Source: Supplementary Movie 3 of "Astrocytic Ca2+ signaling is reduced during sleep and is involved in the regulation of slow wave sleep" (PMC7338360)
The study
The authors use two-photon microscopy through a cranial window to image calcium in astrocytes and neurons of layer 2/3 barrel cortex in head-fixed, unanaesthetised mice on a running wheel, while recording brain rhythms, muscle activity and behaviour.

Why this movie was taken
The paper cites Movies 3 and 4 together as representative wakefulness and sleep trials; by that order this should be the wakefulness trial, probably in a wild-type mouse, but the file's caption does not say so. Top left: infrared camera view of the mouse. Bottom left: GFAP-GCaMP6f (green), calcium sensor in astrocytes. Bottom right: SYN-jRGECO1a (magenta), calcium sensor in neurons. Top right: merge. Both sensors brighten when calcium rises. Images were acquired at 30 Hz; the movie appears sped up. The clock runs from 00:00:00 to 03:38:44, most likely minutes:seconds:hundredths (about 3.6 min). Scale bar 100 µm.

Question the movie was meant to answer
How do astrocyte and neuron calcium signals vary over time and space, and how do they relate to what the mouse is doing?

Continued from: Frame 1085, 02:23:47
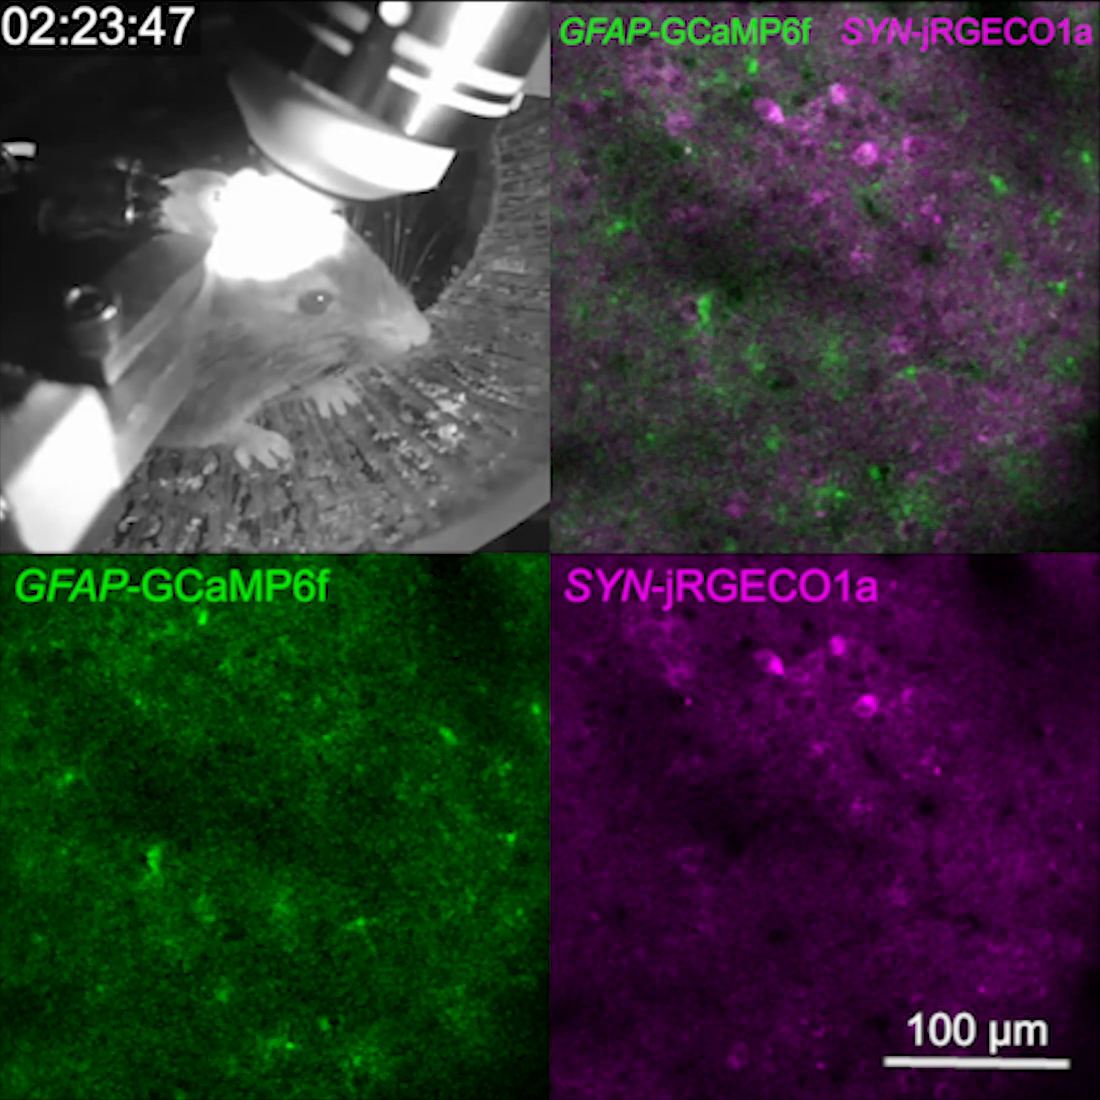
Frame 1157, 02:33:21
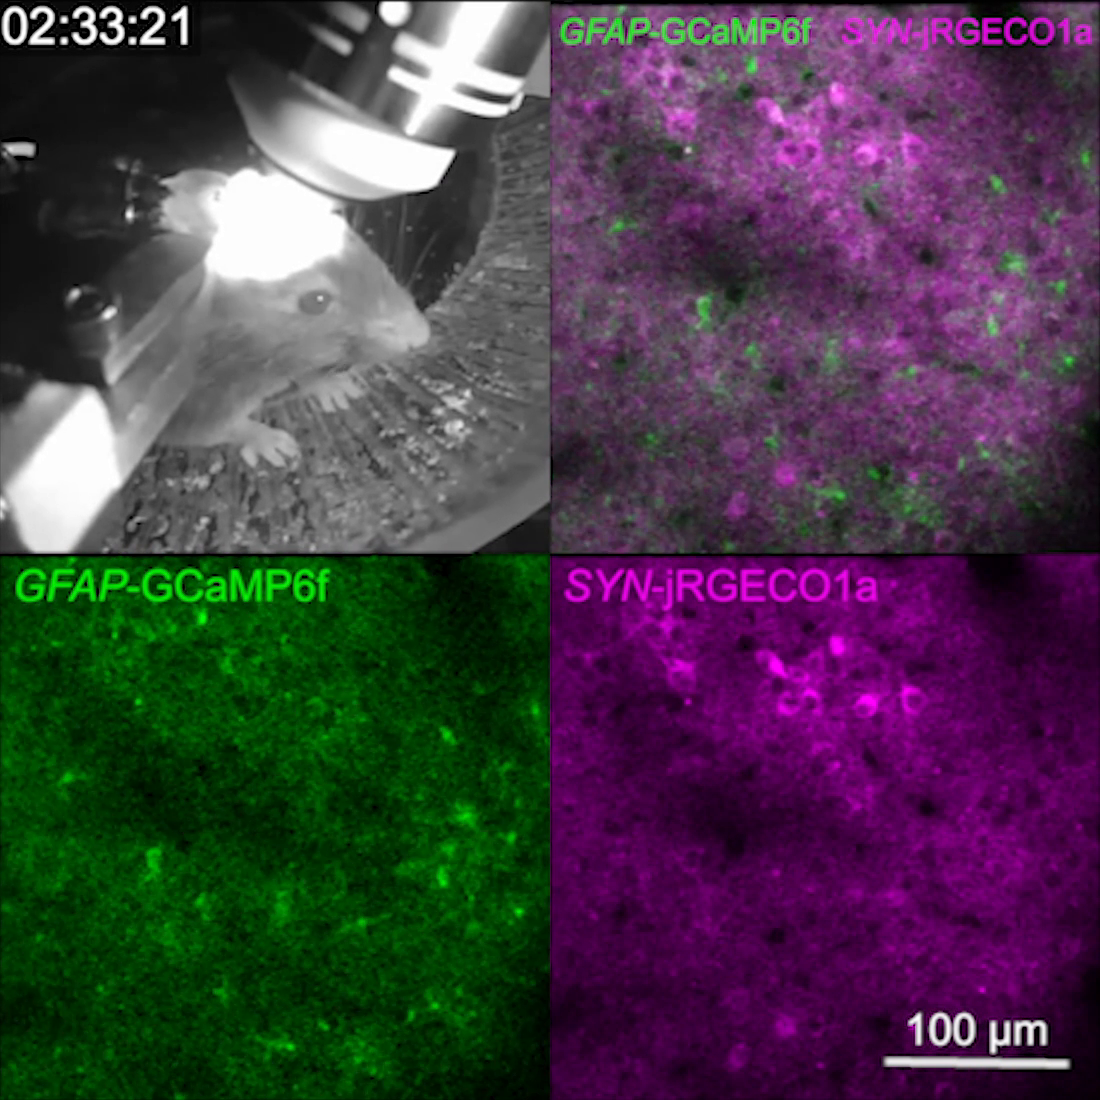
The neurons switch abruptly from sparse activity to a shared calcium rise, and astrocytes on one side of the field are beginning to respond. Apart from one brief neuropil surge near 145 s, which recruits no astrocytes, jRGECO1a fluctuates only slightly until about 152 s. By 153 s it has risen across the neuropil and in several somata, including ring-like cells beside the bright trio. The rings fit a sensor kept out of the nucleus. So rapid a rise fits many neurons firing together, probably from whisker-related or arousal input.

In the astrocytes, GCaMP6f rises in a few patches on that side from about 152.1-152.5 s, within half a second of the first neuropil rise. The two therefore start almost together, and the movie cannot say which population led. Most other astrocytes remain at baseline.

The mouse moves first: after a long still period it takes one short step at about 151.5-152 s that turns the wheel slightly, then holds still. Noradrenaline could link these changes, with slower store release recruiting more astrocytes later. Slight focal displacement may add to the newly visible somata, but the persistent astrocyte spots stay recognisable.

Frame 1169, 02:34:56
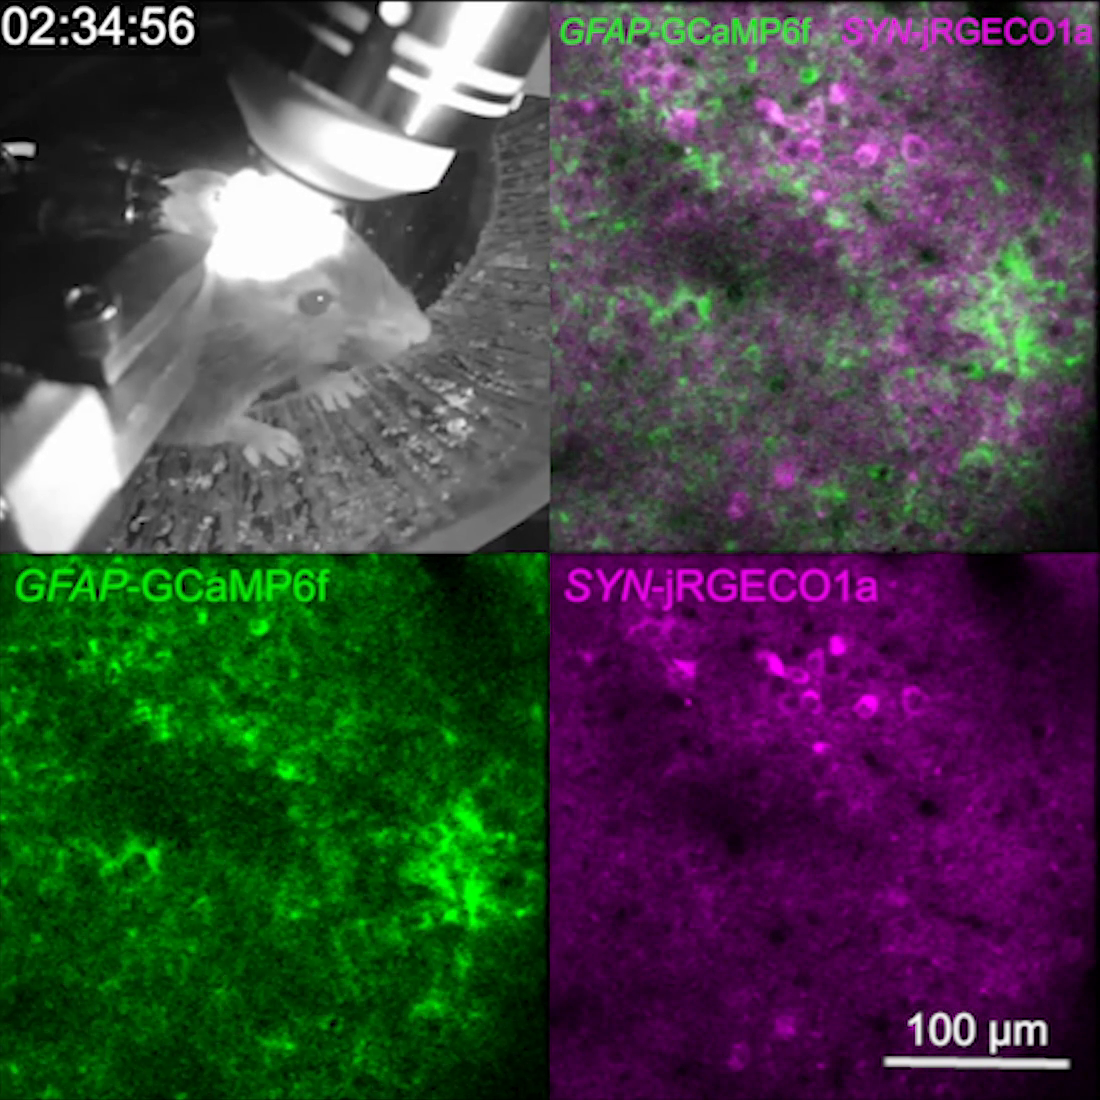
The astrocyte response is spreading from local sites into a network event about a second after the shared neuronal rise. On the side that responded first, separate patches join within about 1.4 s into a bushy GCaMP6f territory roughly 60-70 µm across, about the size expected of one astrocyte and its fine branches. Calcium probably starts in several processes and fills the cell as IP3 receptors recruit one another.

From about 154.1 to 154.6 s, other astrocytes join: patches brighten beneath and beside the neuronal cluster, and a persistent spot extends into a branched process. These sites are separated by dimmer tissue, which fits a diffuse trigger such as noradrenaline reaching many cells better than a single wave leaving the first astrocyte, although unseen links through gap junctions remain possible.

The neuronal neuropil, which rose almost fully in less than a second, now fluctuates around that raised level while GCaMP6f climbs, so neurons reach their plateau before most astrocytes have started. The tapered neuronal profile also brightens again. The mouse's paws and wheel barely change, so the response can grow without sustained locomotion.

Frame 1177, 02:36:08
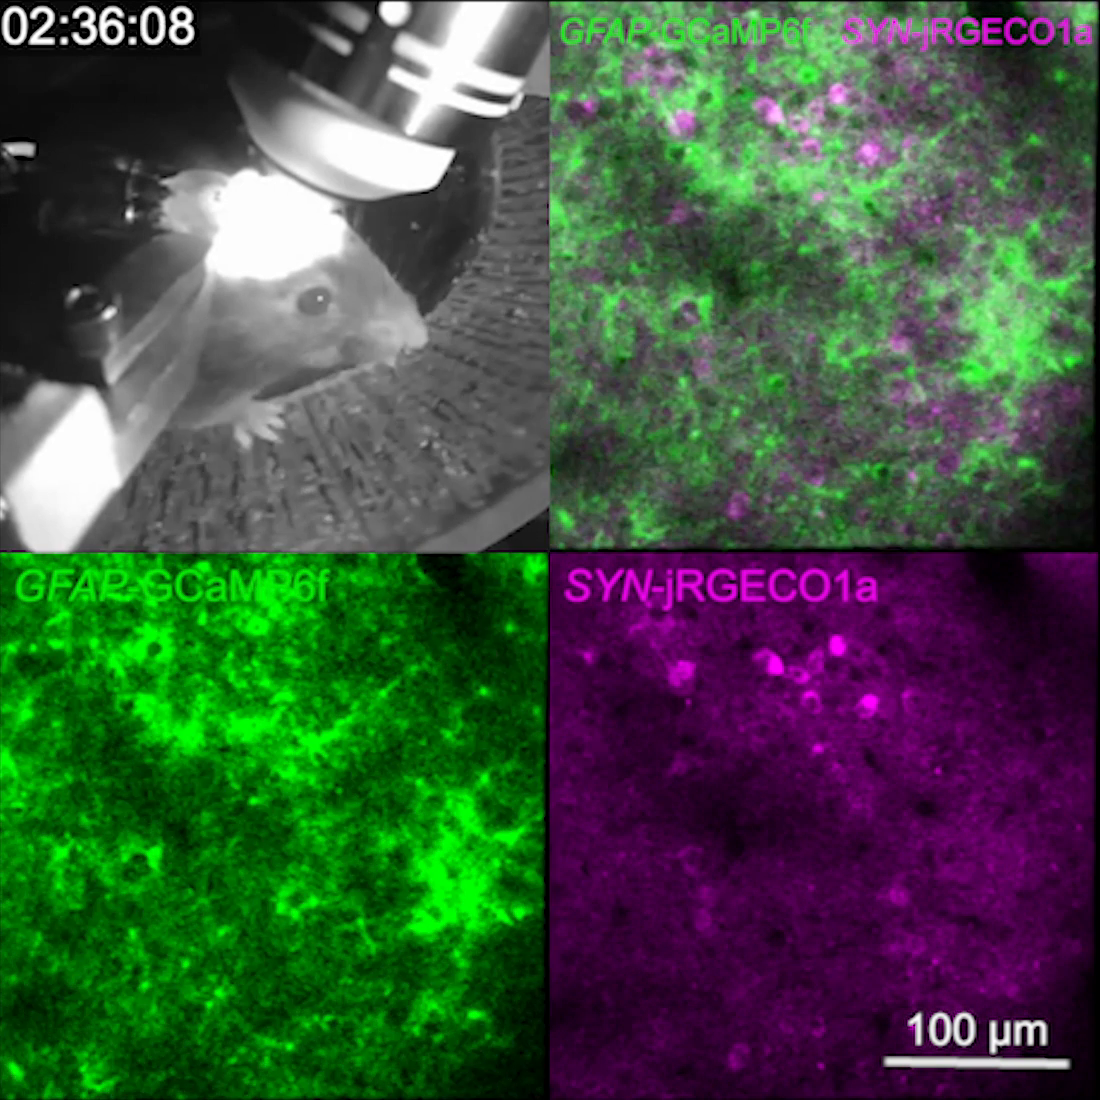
The astrocyte response becomes field-wide as the mouse begins to walk. The wheel blurs, then settles into a new position while the forepaws move, but GCaMP6f was already climbing, so walking probably reinforces a response that arousal or movement onset began. The clock's last field rolls over at 60, so it counts sixtieths, not hundredths; this interval is about 1.2 s.

Separate patches below the neuronal cluster join into a band, a thin process about 60 µm long fills with calcium, and the first bushy territory becomes denser. New sites and the fine mesh between them brighten almost together, strengthening the case for a diffuse signal, probably noradrenaline, with IP3-driven store release amplifying it. Astrocyte processes outline dark profiles; one encloses a faint neuronal soma.

Meanwhile, neuropil jRGECO1a falls and one ring-like soma fades, so astrocyte calcium is still building after the shared neuronal peak. Slight focal displacement during walking may alter individual somata, but hardly explains opposite changes in the two cell types.

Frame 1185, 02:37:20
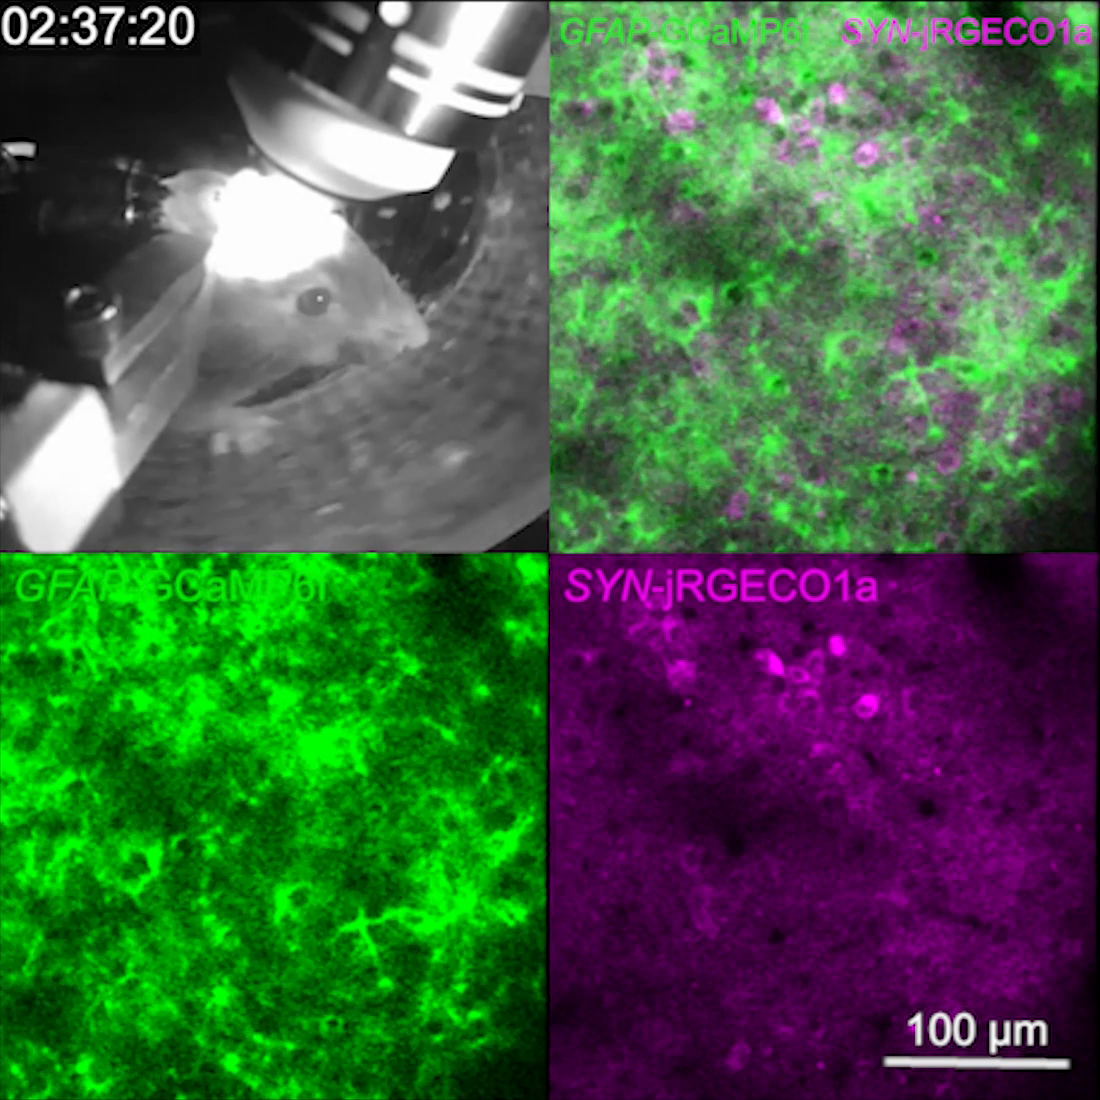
Calcium is now high in astrocytes across the field as the mouse goes from stepping to faster locomotion, its wheel and paw blurred by 157.3 s. Over about 1.2 s, the mesh between hotspots and the previously quiet astrocytes far from the neuronal cluster brighten in GCaMP6f. Part of the band below the cluster becomes a dense patch about 35 µm across, probably a soma and its thick branches. This recruitment at many sites again fits noradrenaline better than a single travelling wave.

Beside the first bushy territory, a branched process lights up and then joins it through a thin bridge, perhaps calcium filling the branches. The territory's core meanwhile looks less dense, so the first responder may already be passing its peak.

Neuropil jRGECO1a rises again by 157.3 s, fitting locomotor or whisker input. One bright soma now looks ring-like and some thin processes vanish, so running has probably shifted focus; that could reshape individual profiles, but hardly explains the field-wide GCaMP6f gain.

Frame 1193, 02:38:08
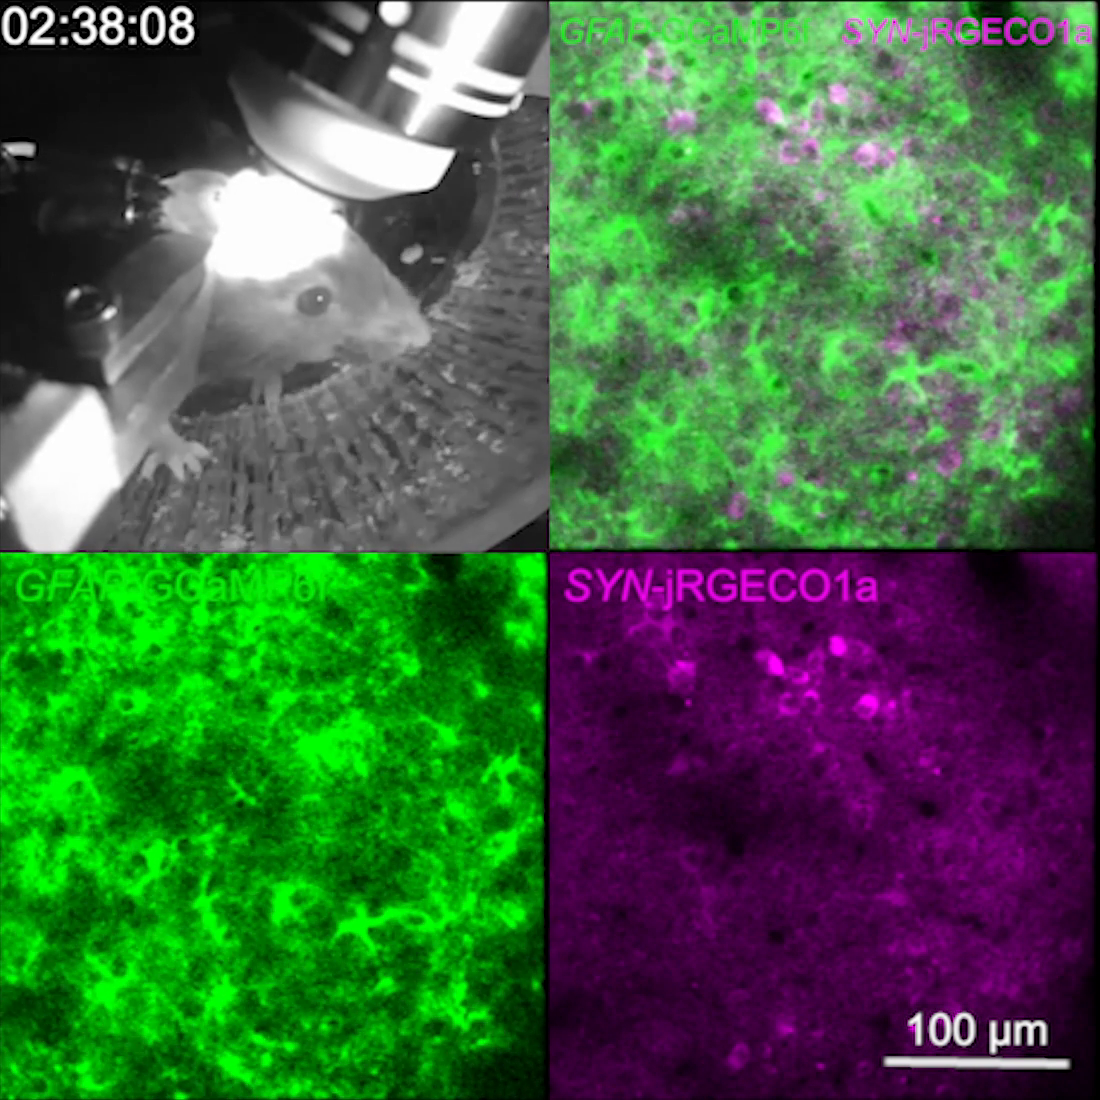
Astrocyte calcium is still climbing toward its field-wide peak, with late responders filling while the first one empties. Over about 0.8 s, a small star-shaped profile in the dim central zone, a branched cell at the edge of the field and an elongated process between persistent spots sharpen in GCaMP6f, and patches far from the neuronal cluster thicken. The bushy mesh of the first territory thins, leaving mainly its branched process and bridge, so the staggered starts appear to be followed by staggered recovery. That fits each astrocyte running its own IP3-driven release and reuptake after a shared trigger, probably noradrenaline.

The mouse slows or pauses: the blurred wheel becomes sharp and the forepaws are planted. Neuropil jRGECO1a stays well above its level before the event, so the neurons remain active too and a slower wheel does not at once quiet either population. The ring-like bright soma looks solid again and neighbouring somata reappear, so focus is probably shifting back; this may explain some newly sharp processes, but not the opposite changes between astrocyte territories so readily.

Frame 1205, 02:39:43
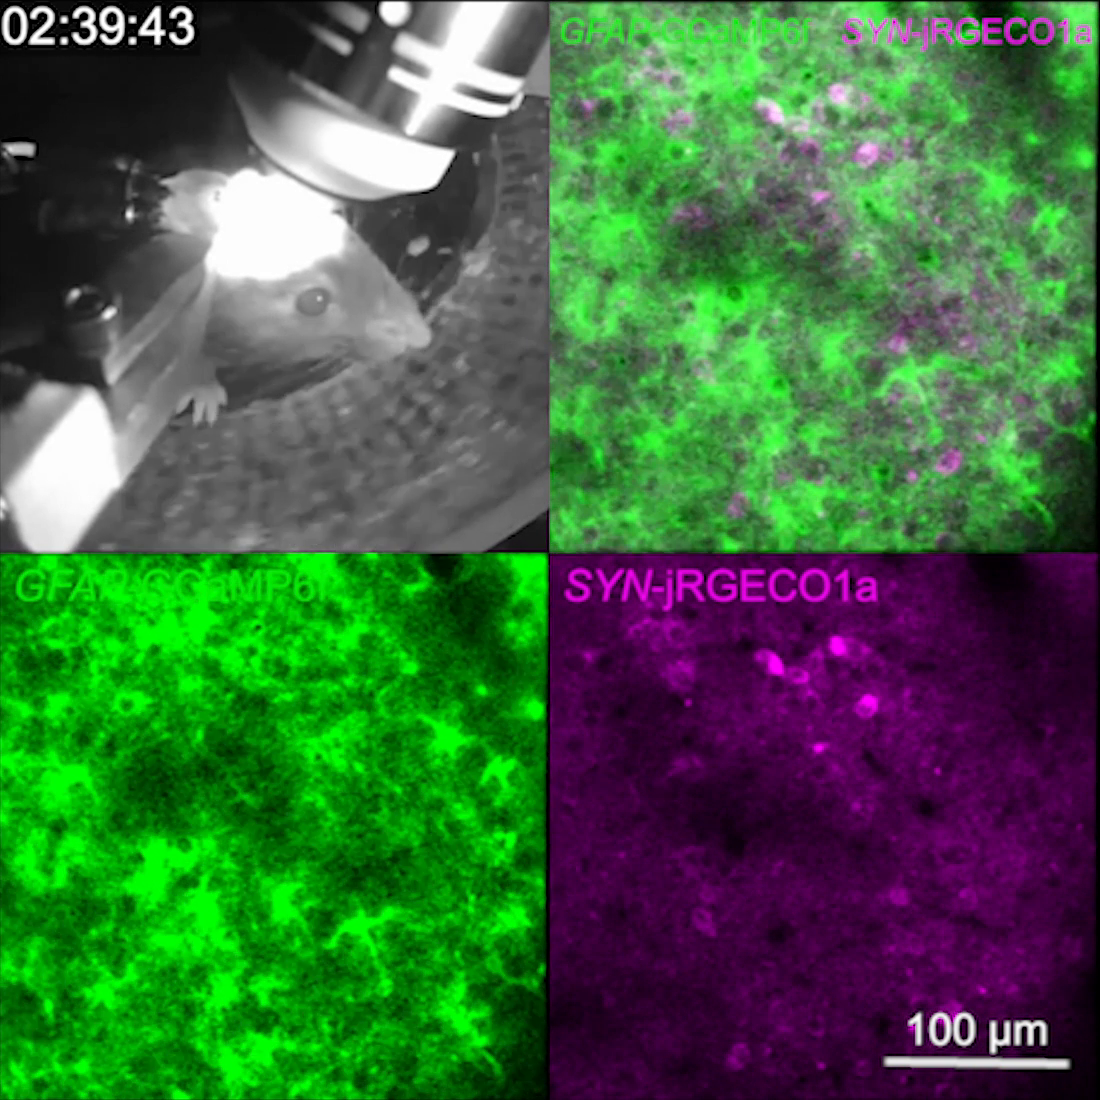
The astrocytes reach their field-wide maximum near 158.9 s and pass the response between them: some clear calcium while others are still filling, so the peak is an average over cells at different phases. Over about 1.6 s the dense patch below the neuronal cluster loses GCaMP6f steadily and breaks into dim mesh, and the first territory loses its bridge but keeps its branched core. Meanwhile astrocytes beyond the dim central zone thicken from thin processes into dense masses, probably calcium invading their somata and thick branches.

The patch's fading begins before the wheel blurs again, while a nearby ring-like astrocyte profile stays in place, so store reuptake and export explain it better than focus alone. The star-shaped profile's fading is less certain.

The mouse lifts and replants its forepaws, then runs again by 159.7 s, so renewed locomotion does not immediately refill the emptying cells; their IP3 receptors or stores may be refractory. Neuropil jRGECO1a declines gradually and shows no matching surge. One small neuronal spot brightens, and several ring-like somata fade or appear, partly perhaps through movement.

